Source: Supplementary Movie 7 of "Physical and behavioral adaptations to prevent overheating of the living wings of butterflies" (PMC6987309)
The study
The authors examine the structures inside butterfly wings, measure how wings absorb sunlight and radiate heat, and test how butterflies respond to wing heating.

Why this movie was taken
It is part of the basic description of wing anatomy. It shows a scent pad, a male pheromone-related organ lying in a pocket between the two wing membranes, in the hickory hairstreak Satyrium caryaevorus. The butterfly was anaesthetised with CO2, scales were brushed off both wing sides, and it was fixed to slides with wax and filmed by microscope with a CCD camera. No stain or fluorescent marker is mentioned for this movie. Hemocytes, semitransparent blood cells, serve as natural tracers of hemolymph. This is the raw version; Movie 6 has hemocytes highlighted. An opening card shows a wing diagram with the scent pad in yellow and a red box around it. Later frames show the close-up, with a flow-speed plot (µm/s) at lower left; its red line probably marks the current time. Labelled 6x speed; no clock or scale bar is visible in the frames checked.

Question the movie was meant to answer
Does hemolymph move within the scent pad, and if so, where, in what direction, and how does its speed behave over time?

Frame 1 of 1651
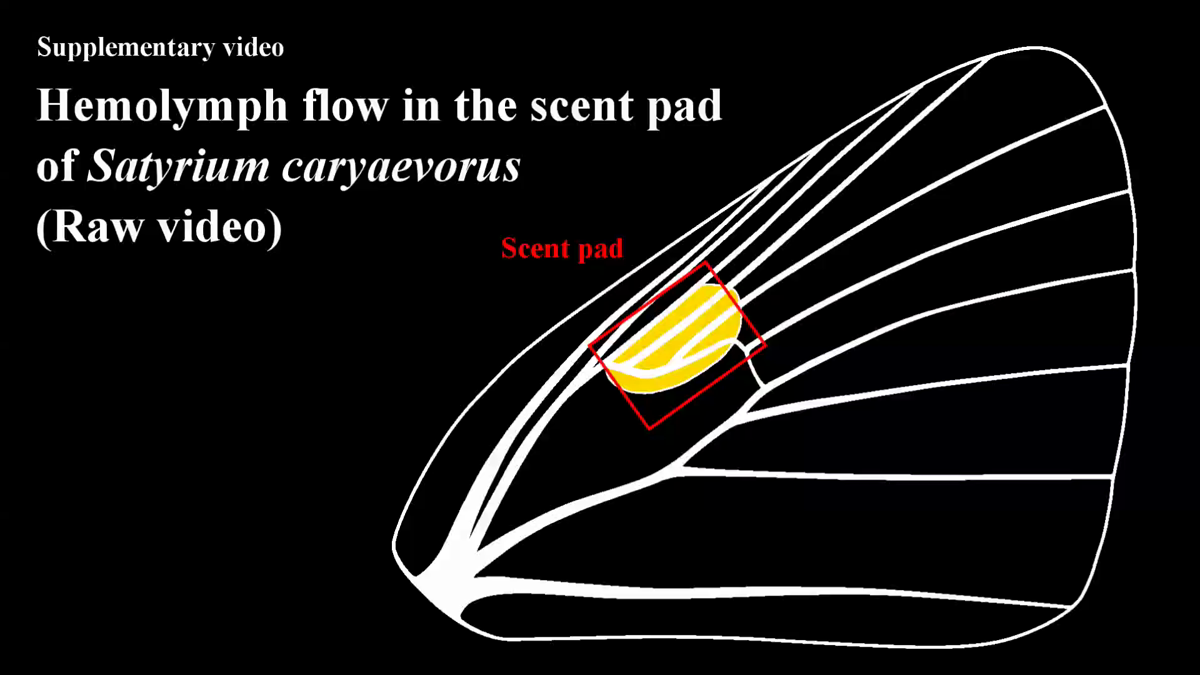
The scent pad of this male hairstreak is a pocket of living tissue between the two wing membranes. The opening diagram places it toward the leading edge, at the far end of the large central cell, where several veins branch and run out toward the wing margin. Those veins are cuticular tubes. In insect wings generally they carry hemolymph, tracheae and nerves, and hemolymph is moved by the dorsal heart and by accessory pumps in the thorax, often with pauses or reversals. A scent pad bears specialised scales whose secretory cells make or release male pheromone; such cells would need water, fuel and precursors, and being embedded in a thin, easily dried wing they probably depend on local hemolymph supply.

The experiment asks whether hemolymph actually enters the pad, by which routes and in which direction, and whether it moves steadily or in pulses. Drifting hemocytes will report this without dye, now that the scales that would hide them have been brushed away. CO2 anaesthesia could itself alter heart rhythm, so the speeds may not match those of an alert butterfly.

No living tissue is visible yet: the card's title announces flow, but this drawing shows only anatomy, so the pad's circulatory state remains unknown.

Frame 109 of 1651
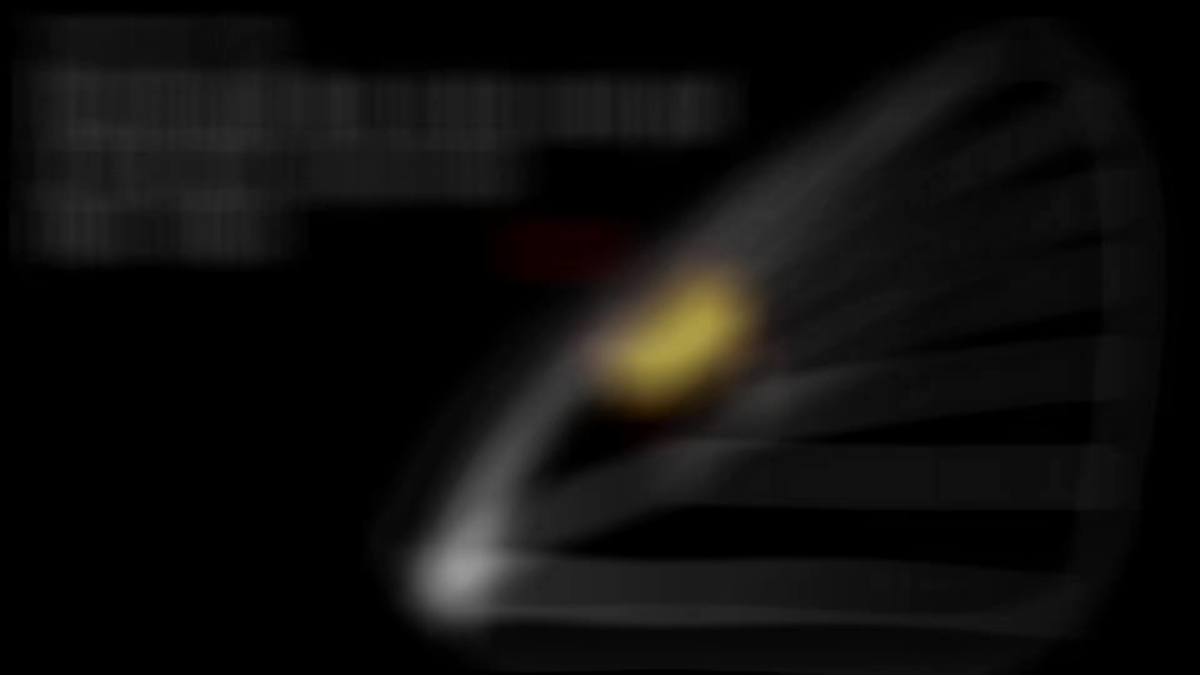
The scent pad's circulation is still unseen: the wing diagram stays unchanged and then dissolves as the movie moves toward the close-up, so the fading reports nothing about the tissue.

The drawing does sharpen what to look for. The pad does not hang from the end of one vein. Several veins cross it, and a vein arriving from the wing base branches within its basal part before continuing toward the margin. If those tubes open into the pocket, hemolymph could enter near the base, bathe the pheromone tissue and leave distally, or run the other way when pumping reverses. If they stay sealed, hemocytes should keep to the vein tracks and the pad cells would depend on exchange across the vein walls. Only drifting hemocytes can separate these possibilities.

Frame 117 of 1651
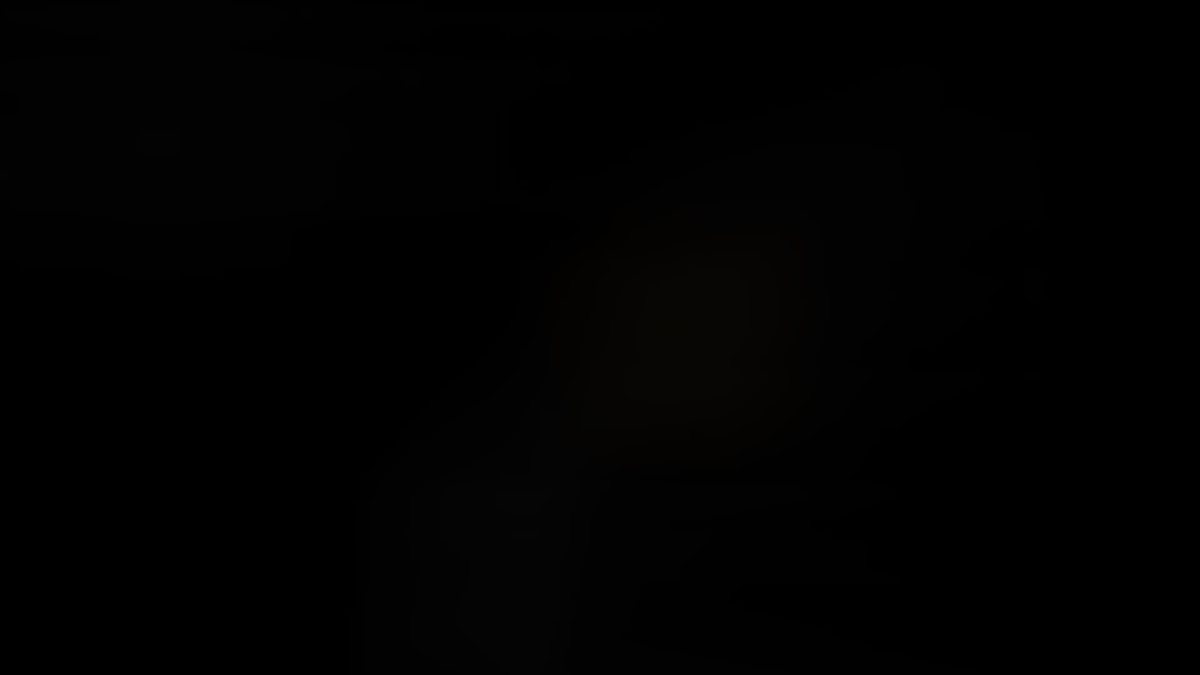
The scent pad's hemolymph has still not been observed: the wing drawing only finishes fading to near black, with pad and veins dimming together, so this interval says nothing about pumping, hemocyte movement or the state of the pheromone tissue. The dimming is an editing transition, not a loss of perfusion, and it leaves open whether the veins open into the pocket or stay sealed through it.

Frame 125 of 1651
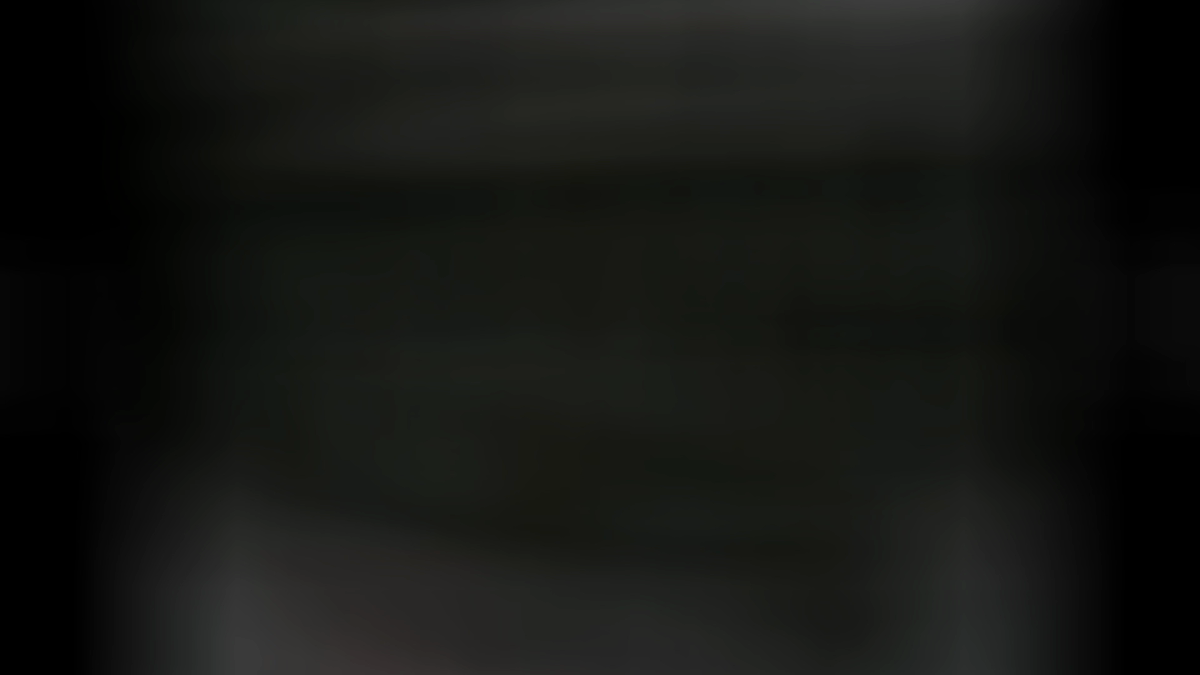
The scent pad itself now comes into view for the first time, probably as the broad, dense band of tissue lying between paler areas of wing. If the light is transmitted, that contrast fits a pocket packed with secretory cells and hemolymph, which would absorb and scatter more light than the thin, nearly cell-free membrane around it. Remaining pigment or scale sockets could also darken it. A darker strip runs along one edge of the band and a shorter one extends partway into it; these may be veins bordering and entering the pad, but they are too blurred to show whether they open into the pocket.

The rising brightness is the movie fading in, not hemolymph filling the tissue, since the whole view brightens together and the band keeps its layout. No hemocyte can be made out yet, so flow and its direction remain untested.

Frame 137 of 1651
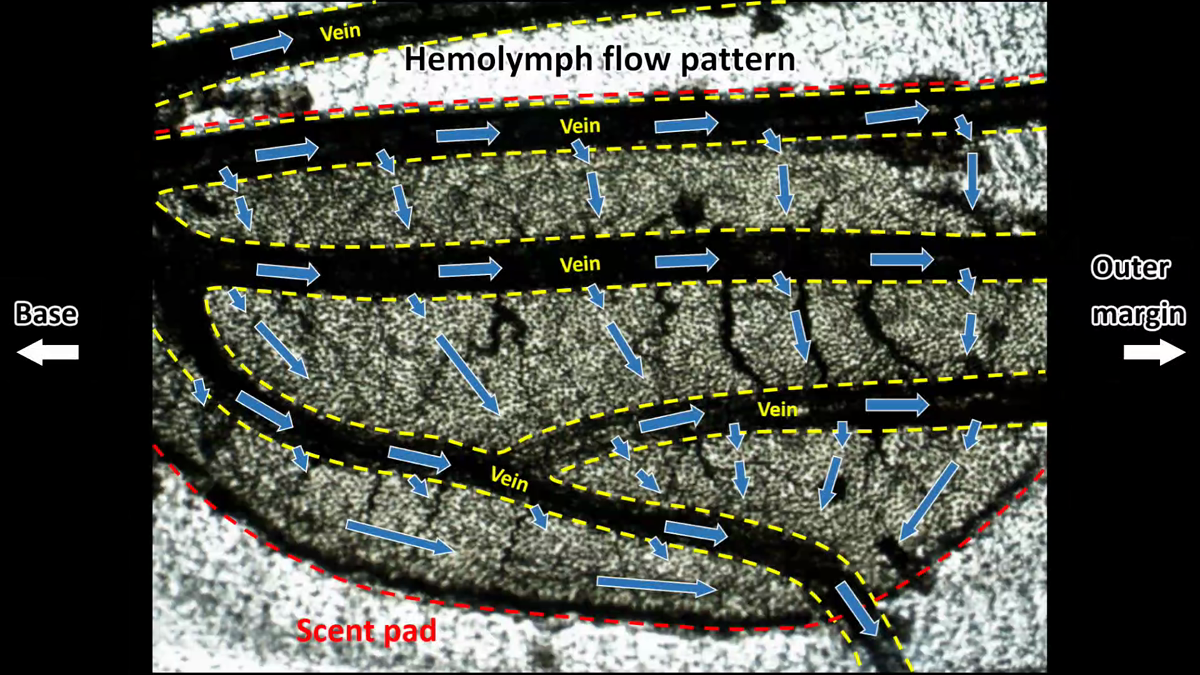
The scent pad, by the authors' reading, is perfused through leaky veins: their arrows carry hemolymph from the wing base toward the margin along every vein, and short arrows cross the vein walls into the surrounding tissue. That would bathe the pheromone-related cells directly, favouring the open arrangement over sealed veins. The cross-flow always leaves on the same side of each vein, toward the pad's curved rear edge. In most compartments it also slants distally, but beyond the vein fork it slants back toward the base, so the arrows converge on the distal rear corner where one vein leaves the pad. This suggests that pressure is lowest there. These arrows are the authors' summary on a still picture, so they cannot tell steady from pulsed flow.

The now-sharp tissue shows that veins divide the pad into several compartments, so my earlier picture of one dense pocket was too simple. Its fine, dense granularity fits closely packed cells or scale sockets. Thin dark threads crossing between veins are probably tracheae, which would supply oxygen, though membrane folds could look similar.

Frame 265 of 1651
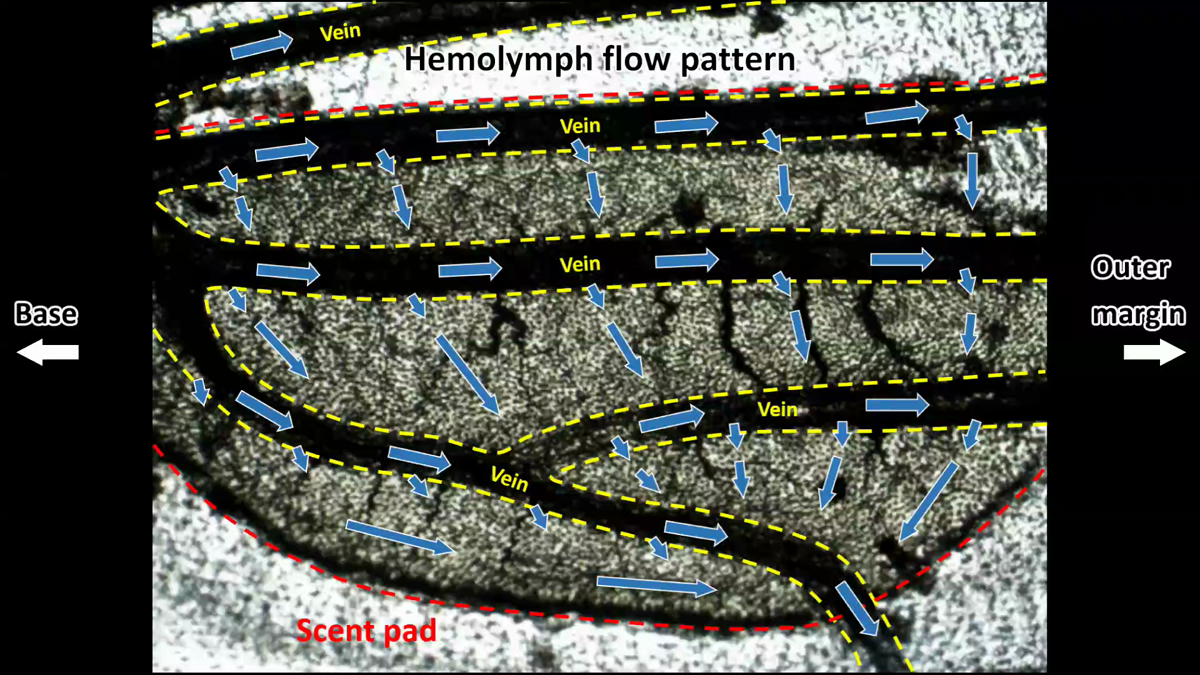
The scent pad shows no change, because this stretch is a still image held for the annotations; it says nothing about whether flow is steady, pulsed or paused.

The arrows do suggest an outlet. Hemolymph from the neighbouring compartments converges on the vein leaving the distal rear corner, making it the likely drain, although no arrow is drawn re-entering a vein. The paper's supplement reports that hairstreak scent pads are filled from the radial veins and emptied at this corner by a local "wing heart" that beats a few dozen times a minute. In the related hairstreak Parrhasius m-album the authors' movie shows this junction pulsing about once a second. A pump at the same corner here would pull hemolymph across the pad by suction, with each compartment passing it to the next, so that pheromone tissue is bathed in series. No beat can be judged from a still image.

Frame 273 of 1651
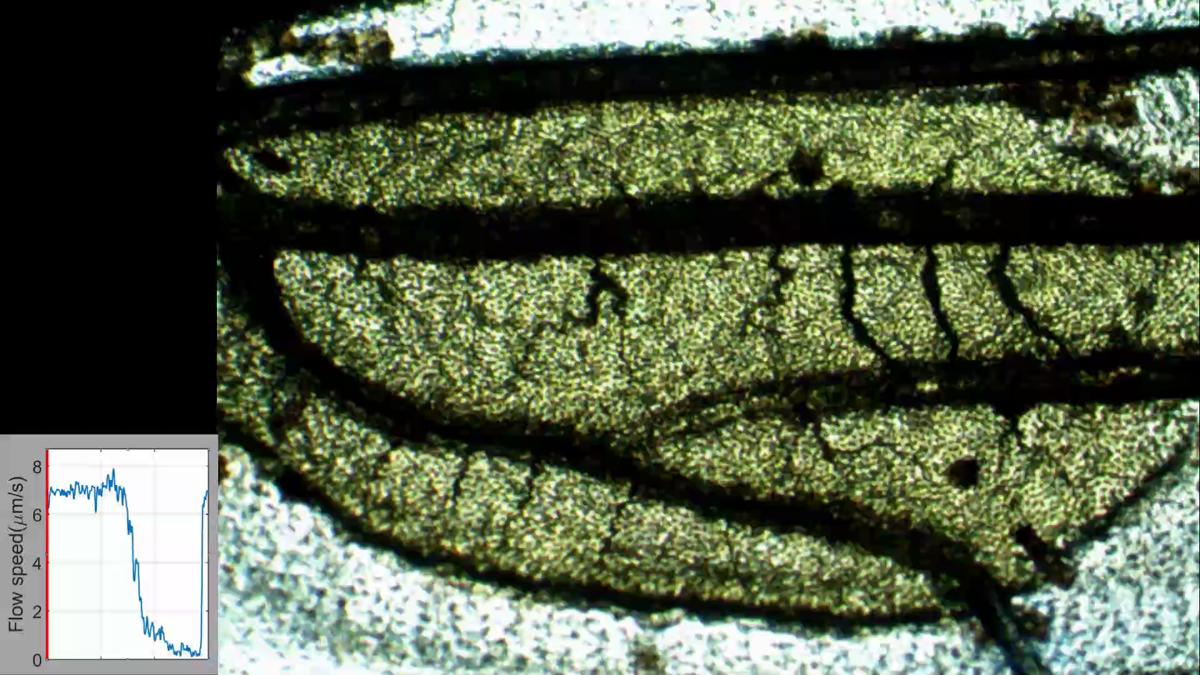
The scent pad's hemolymph now has a measured time course, plotted beside what appears to be the start of the raw recording. The trace climbs briefly from about 6 to 7 µm/s, as if a bout of flow had just begun, holds there and peaks just below 8. It then falls in steps to a shoulder between 1 and 2, creeps almost to zero, and rebounds abruptly to about 7. Only the first instant has been reached, too little to judge hemocyte movement.

Several µm/s is very slow for an insect wing: grasshopper wing veins reach 0.5 to 2.6 mm/s (PMC10036482), and the authors plot about 1 mm/s in a painted lady vein. The trace may report seepage through the pad tissue, or an average over much of it; its absolute scale should be checked against hemocyte motion. A stepped decline and sharp restart suggest that the driving pressure fades and then returns. A pause of the wing heart reported at the outlet of hairstreak pads would do this, as would a change in supply from the body; CO2 could affect either. The plot gives speed, not direction.

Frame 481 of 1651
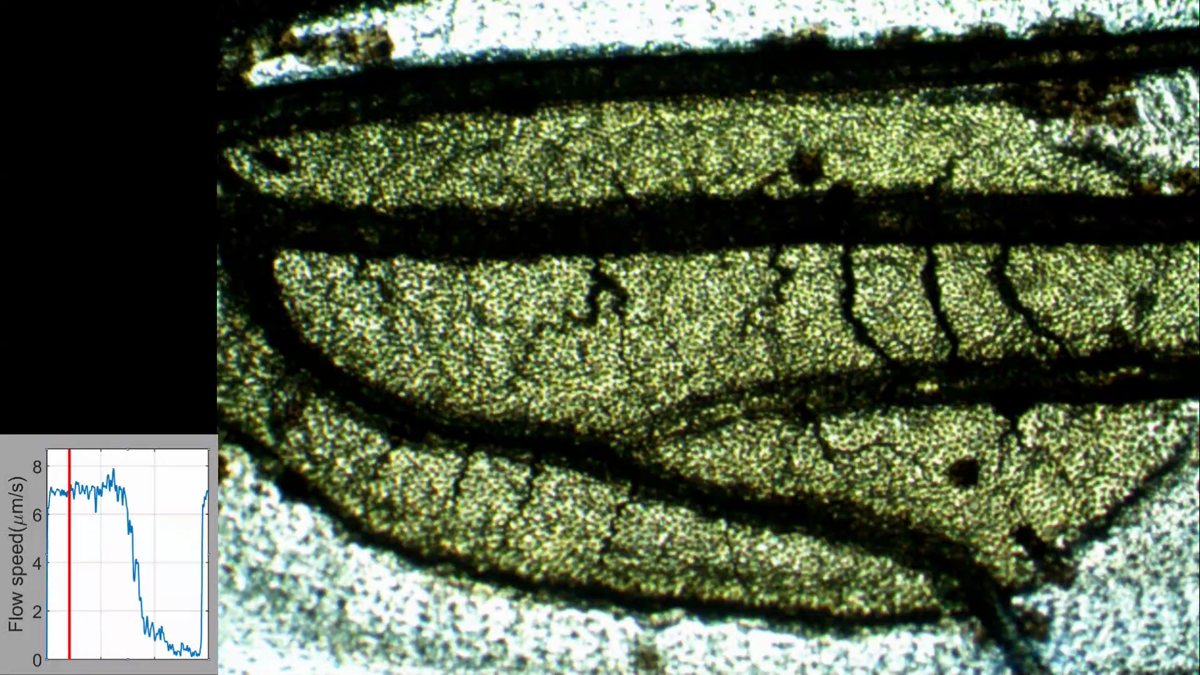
The scent pad is steadily perfused, and its hemolymph moves one way through the tissue. Against the anchored granules and threads, faint hemocytes drift through the spaces between veins: outward and toward the rear in the front and middle compartments, and back toward the base and the rear in the far part beyond the fork. Their paths converge on the distal rear corner, where one vein leaves the pad. This supports the authors' arrows inside the compartments, while the veins themselves are too dark to show hemocytes clearly. The membrane outside the pad shows no comparable drift, and the rear compartment carries far fewer moving cells.

Played at 25 frames per second, hemocytes cover roughly a twentieth of the pad's length each second. A hairstreak pad is probably 2 to 3 mm long, so that means around 100 µm/s, far above the plotted 7 µm/s. The trace may be an average that includes still tissue, or be mis-scaled, so I trust it for timing more than for absolute speed.

The convergence fits suction from a wing heart at that corner, as the authors report for hairstreaks, though I see no beat here. The veins neither widen nor narrow visibly. Small ripples in speed could be damped pump strokes or tracking noise.

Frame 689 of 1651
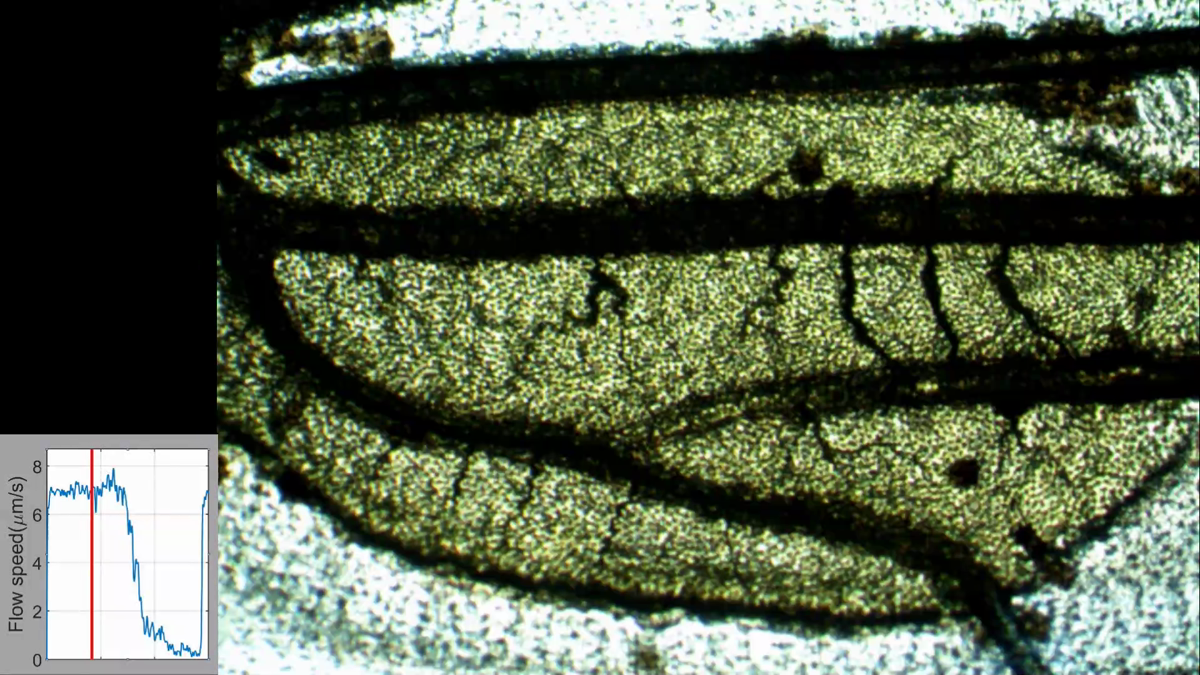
The scent pad continues its steady perfusion: plotted speed stays near 7 µm/s up to the edge of a brief dip toward 6, and hemocytes keep drifting between the veins toward the distal rear corner. Veins, compartment borders, crossing threads and dark spots keep their shape and place, so nothing suggests that a narrowing vein controls the supply.

The duration is informative. No speed label is shown in this clip, so it is probably real time; at 25 frames per second this interval lasts about 8 seconds and the plateau so far about 17. A wing heart beating about once a second, as the authors' movie of a related hairstreak shows, would make many strokes in that time. Compliant walls, narrow tissue spaces or the speed averaging would have to smooth them, because hemocytes advance without an obvious pulse here. The later decline on the trace would then reflect a change in a whole bout of pumping rather than one missed beat.

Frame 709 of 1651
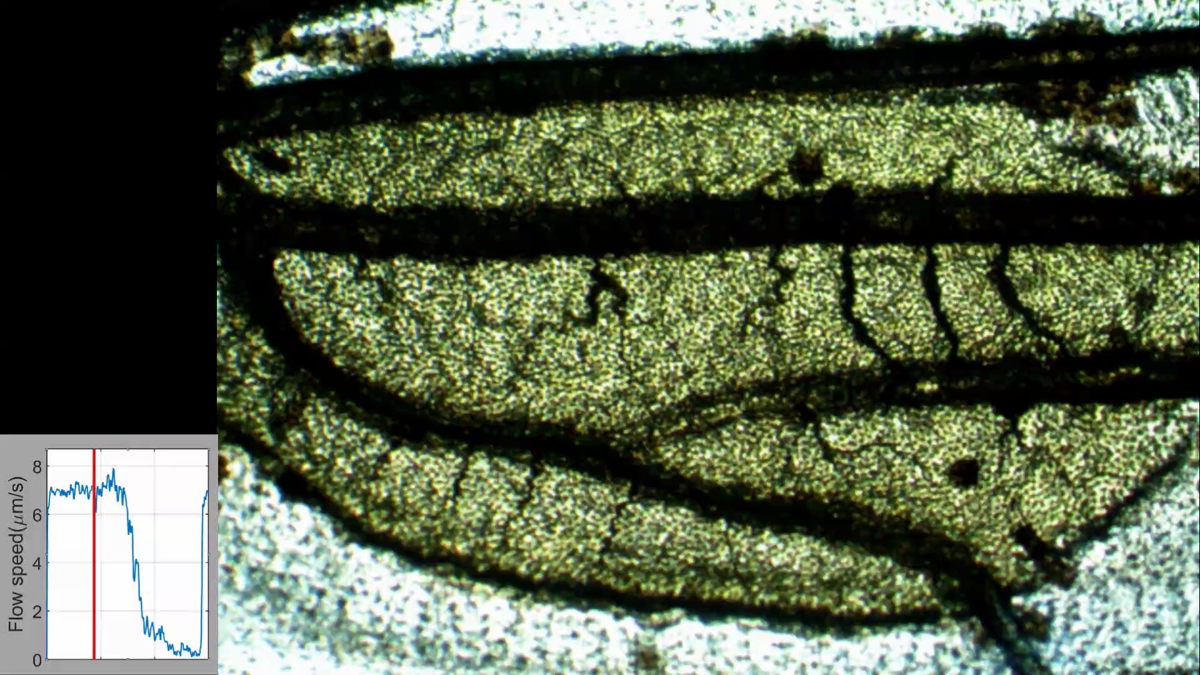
The scent pad is still perfused at close to its plateau speed, as the time marker moves only slightly, to the start of the brief dip toward 6 µm/s. The trace recovers straight afterwards, so this dip is not the start of the long decline. It could be a momentary weakening of the pump, a few hemocytes slowing in narrow spaces between pad cells, or tracking noise. The veins keep their width and the compartments their outlines, so a squeeze or constriction within the pad is an unlikely cause, though a small change could escape notice.

This interval lasts under a second of real time at 25 frames per second. At the pace seen through this clip, a hemocyte crosses only about a twenty-fifth of the pad's length, still several cell lengths. Its semitransparent body is easily lost in the granular tissue from one frame to the next, but the overall drift remains toward the outlet corner.

